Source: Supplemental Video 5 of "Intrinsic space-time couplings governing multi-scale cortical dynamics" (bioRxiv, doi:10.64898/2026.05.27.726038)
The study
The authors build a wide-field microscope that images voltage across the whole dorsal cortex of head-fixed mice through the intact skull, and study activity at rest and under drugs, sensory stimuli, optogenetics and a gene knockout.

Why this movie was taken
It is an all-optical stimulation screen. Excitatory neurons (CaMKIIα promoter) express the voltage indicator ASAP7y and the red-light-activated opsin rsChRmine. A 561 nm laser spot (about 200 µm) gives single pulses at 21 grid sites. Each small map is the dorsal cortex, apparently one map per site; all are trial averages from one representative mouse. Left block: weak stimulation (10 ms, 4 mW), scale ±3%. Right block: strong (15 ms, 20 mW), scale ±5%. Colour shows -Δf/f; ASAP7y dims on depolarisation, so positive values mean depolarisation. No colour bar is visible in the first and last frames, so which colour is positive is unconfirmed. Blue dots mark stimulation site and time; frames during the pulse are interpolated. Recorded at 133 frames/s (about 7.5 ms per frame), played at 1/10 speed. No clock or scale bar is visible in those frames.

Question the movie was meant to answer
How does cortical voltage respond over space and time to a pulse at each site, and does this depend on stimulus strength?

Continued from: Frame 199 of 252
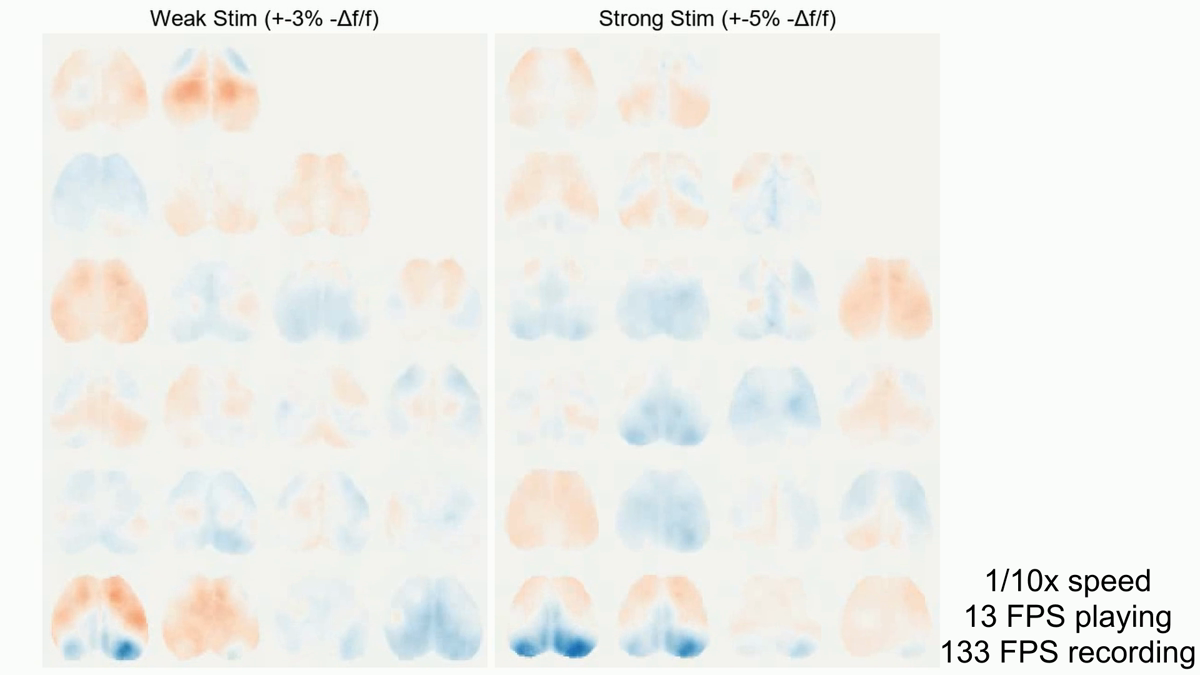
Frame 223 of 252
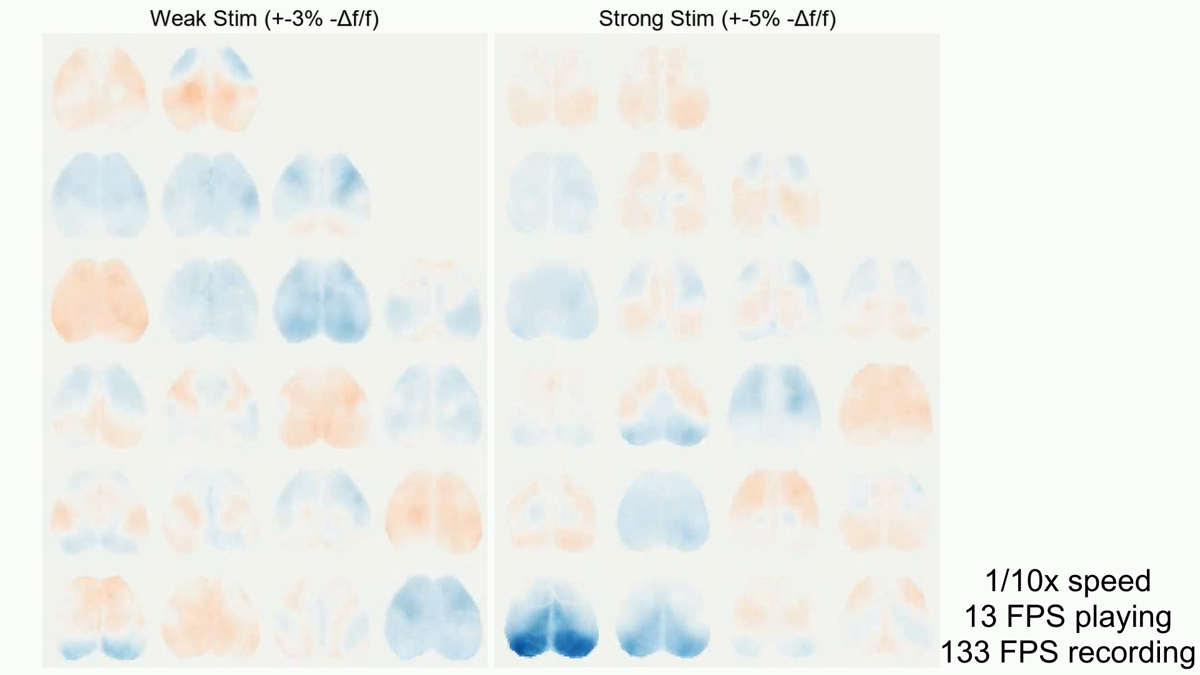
The shared rebound has broken into area-specific cycles that are no longer aligned between sites, probably as local inhibition, adaptation and thalamic return run at different speeds. Over about 100 ms, both strong posterior-medial maps push the visual trough forward along the midline and lose their frontolateral depolarisation. The trough bottoms about 0.3 s after the middle of the first one, a pace of roughly 3 Hz. The more medial deepens most and has barely begun to recover, so inhibition or withdrawn drive lasts longest there. The weak map at this site loses its frontolateral depolarisation too, but its trough stays in visual cortex, so stimulus strength may affect reach.

Under a strong central pulse, activity instead returns from the front: frontolateral cortex depolarises while the trough retreats to visual cortex. The weak anterolateral map turns negative in both frontal territories as its strong counterpart drifts positive, supporting a delayed weak cycle.

Several other weak maps swing broadly with opposite signs in both hemispheres. Ongoing brain-state fluctuations probably increasingly mask the evoked response.

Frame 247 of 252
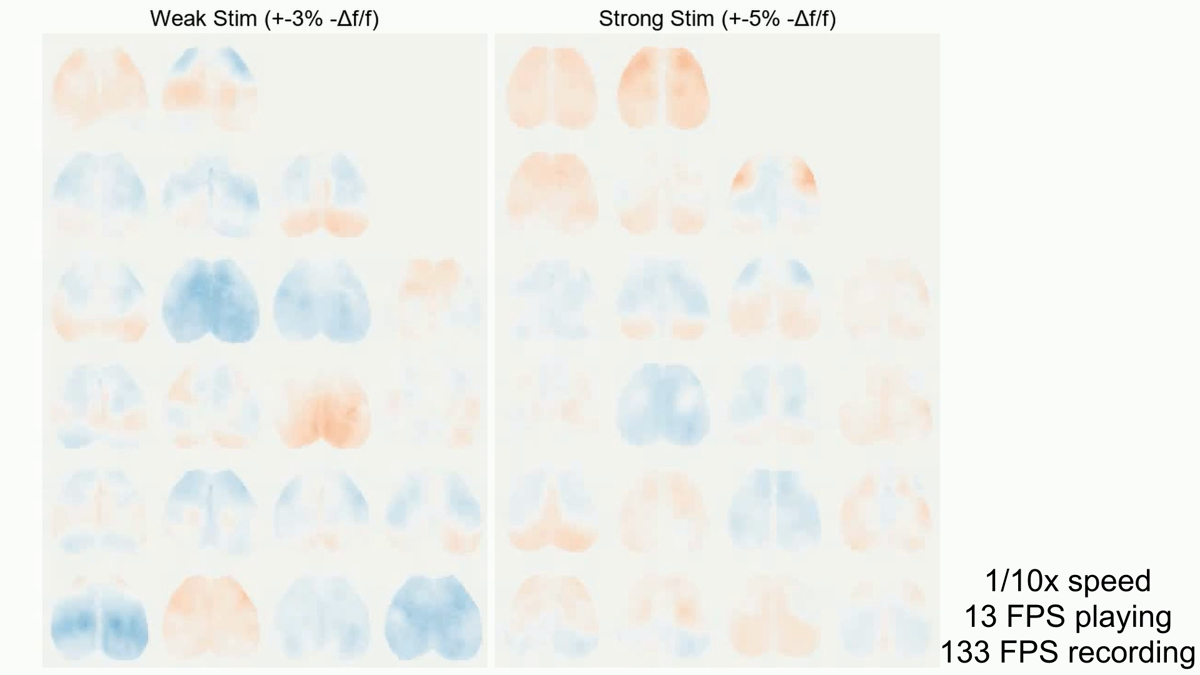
The cortex is returning to a state like its pre-pulse one: ongoing bilateral activity now dominates, as the evoked cycles probably lose alignment across trials. Over about 100 ms, the visual troughs of both strong posterior-medial maps fill to near baseline, so whatever inhibition or withdrawn drive held them was transient.

The weak map at that site first loses its visual trough, then develops a new bilateral one, deepest in front of visual cortex. That corrects the earlier suggestion that weak drive limits its forward reach.

Strong anterolateral drive ends with sharp mirror frontolateral depolarisation around a negative midline, as its weak counterpart's frontal negativity eases and visual cortex depolarises. Another strong posterior map peaks frontally, then turns mildly negative. After one central pulse, negativity spreads forward around lateral spots near baseline.

These could be late thalamocortical cycles, but similar swings in many weak maps make spontaneous fluctuations or arousal equally plausible. Site and strength clearly shape the early response; this late activity is weak evidence for either.

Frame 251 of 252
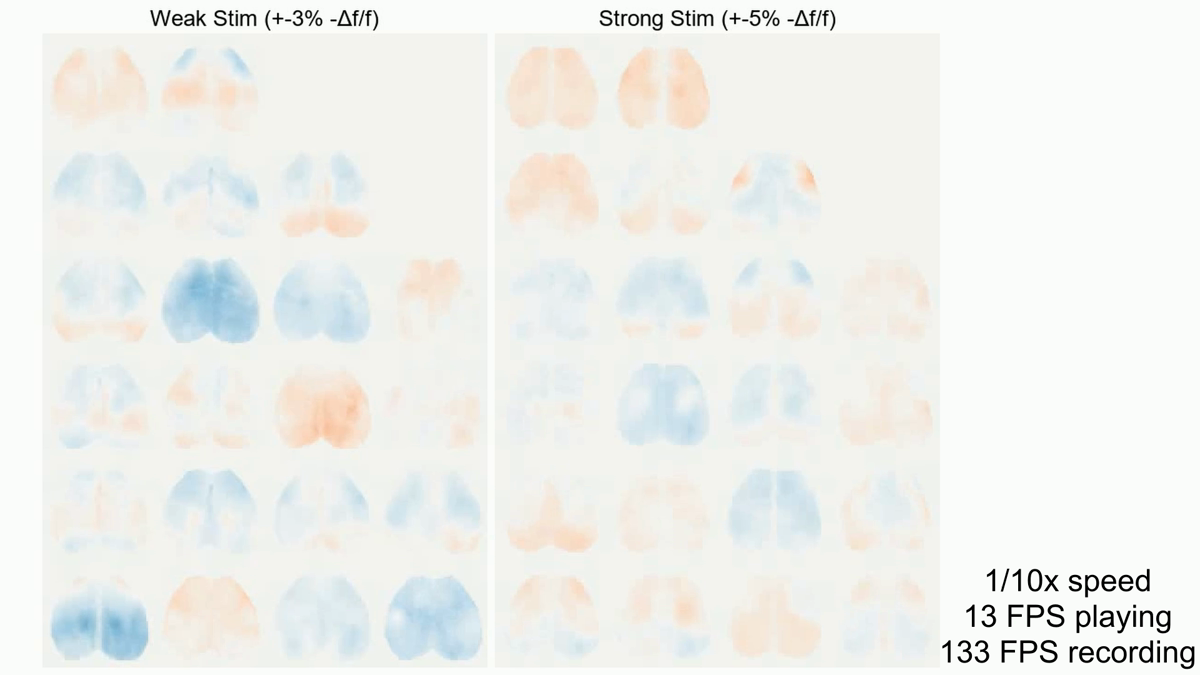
The cortex barely changes over about 15 ms (roughly two new recorded frames): slow, mostly bilateral voltage patterns persist, and no new evoked wave appears. Soon after the pulse, a similar interval was enough for widely recruited cortex to lose much of its depolarisation. The slower pace now fits ongoing thalamocortical and neuromodulatory input better than opsin current or strongly synchronised synaptic drive.

The mirror frontolateral depolarisation after strong anterolateral drive eases slightly, as does the broad depolarisation in one strong frontal map. The bilateral trough of the weak posterior-medial map stays deep, so inhibition or withdrawn excitatory drive still holds that cortex down. One weak central map remains broadly negative, while a neighbouring site's map stays depolarised, showing that baseline has not fully returned everywhere. Without unstimulated trials for comparison, these remnants cannot be divided between late evoked cycles and spontaneous activity that averaging has not cancelled.

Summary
Excitatory cortical neurons turn a brief rsChRmine-driven depolarisation into a sequence of excitation, undershoot and rebound, which ASAP7y reports as summed membrane voltage. Times are approximate, at about 4.2 ms per movie frame, counted from when the stimulation marks appear (frame 90).

Before the pulse, the cortex showed faint, mostly bilateral fluctuations (frame 73). Maps shown while the marks are on are interpolated; the first recorded afterwards, at about 40–45 ms, show depolarisation well beyond the lit tissue. Strong frontal and somatosensory drive has by then engaged both hemispheres, probably through cortico-cortical and callosal synapses, while tissue at many weak sites is already fading. By about 85 ms, most of the excitation had collapsed. An undershoot deepened to its floor at about 155–195 ms, probably through inhibition, potassium currents and lost thalamic or recurrent drive.

Frontal cortex rebounded first, at about 230 ms. By 280 ms a broad bilateral depolarisation stood ahead of still-negative visual cortex, which at most sites followed by about 290–360 ms. The maps then diverged into site-specific swings. By about 650 ms, ongoing fluctuations could no longer be separated from late evoked activity.

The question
The movie answers this partly: the early answer is clear, the late one is not. Strong frontal, anterolateral and central somatosensory pulses recruit both hemispheres, whereas posterior pulses stay more regional and lit-side (frames 99–105). Strength extends reach and deepens the bilateral undershoot and rebound at many sites (frames 105–157). The effect depends on site: weak anterolateral drive already recruits both frontal areas, while strong posterior drive often stays local.

Amplitudes cannot be compared by eye across the two scales, and strong maps saturate. "Strong" changes both power and duration, interpolation hides onset and the order of recruitment before frame 99, and one mouse gives no measure of variability. Differences after about frame 199 may be spontaneous: the study's unstimulated recording shows similar mirror frontolateral and central patterns.

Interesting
1. Rebound travels from front to back across several strong sites (frames 145–176). A shared frontal-thalamic loop could time it. In awake mice, electrical pulses to deep cortex also produce about 125 ms of silence and then a rebound, linked to thalamic bursting (PMC10328504). I am fairly confident in the sequence, less so in the mechanism, since arousal or movement could contribute. Thalamic recordings or silencing, with movement tracked, would test this.

2. Posterior-medial drive at both strengths produces repeated visual troughs about 0.3 s apart (frames 121–223). This resembles the 3–5 Hz oscillation that visual and retrosplenial cortex share in other work (PMC12894671). My confidence is moderate: the weak map's extreme, temporarily midline-bounded response (frame 121) could reflect a few unusual trials, and midline vessels could contribute to the midline part. Single-trial analysis and sham pulses would show whether the light resets a rhythm.

3. Several frontal pulses, weak and strong, evoke a late focus in posterior-lateral cortex opposite the lit side: depolarised at first (about 70–110 ms, frames 107–116), then negative (frames 121–140). Excitation before suppression fits a visual response to laser light reaching the lit-side eye, although a polysynaptic or long-range inhibitory input remains possible. Long-wavelength optogenetic light can excite the mouse retina (PMC4686123). Confidence in the focus is fairly high, in its cause low. Eye shielding, opsin-negative mice and spots beside the cortex would separate these.

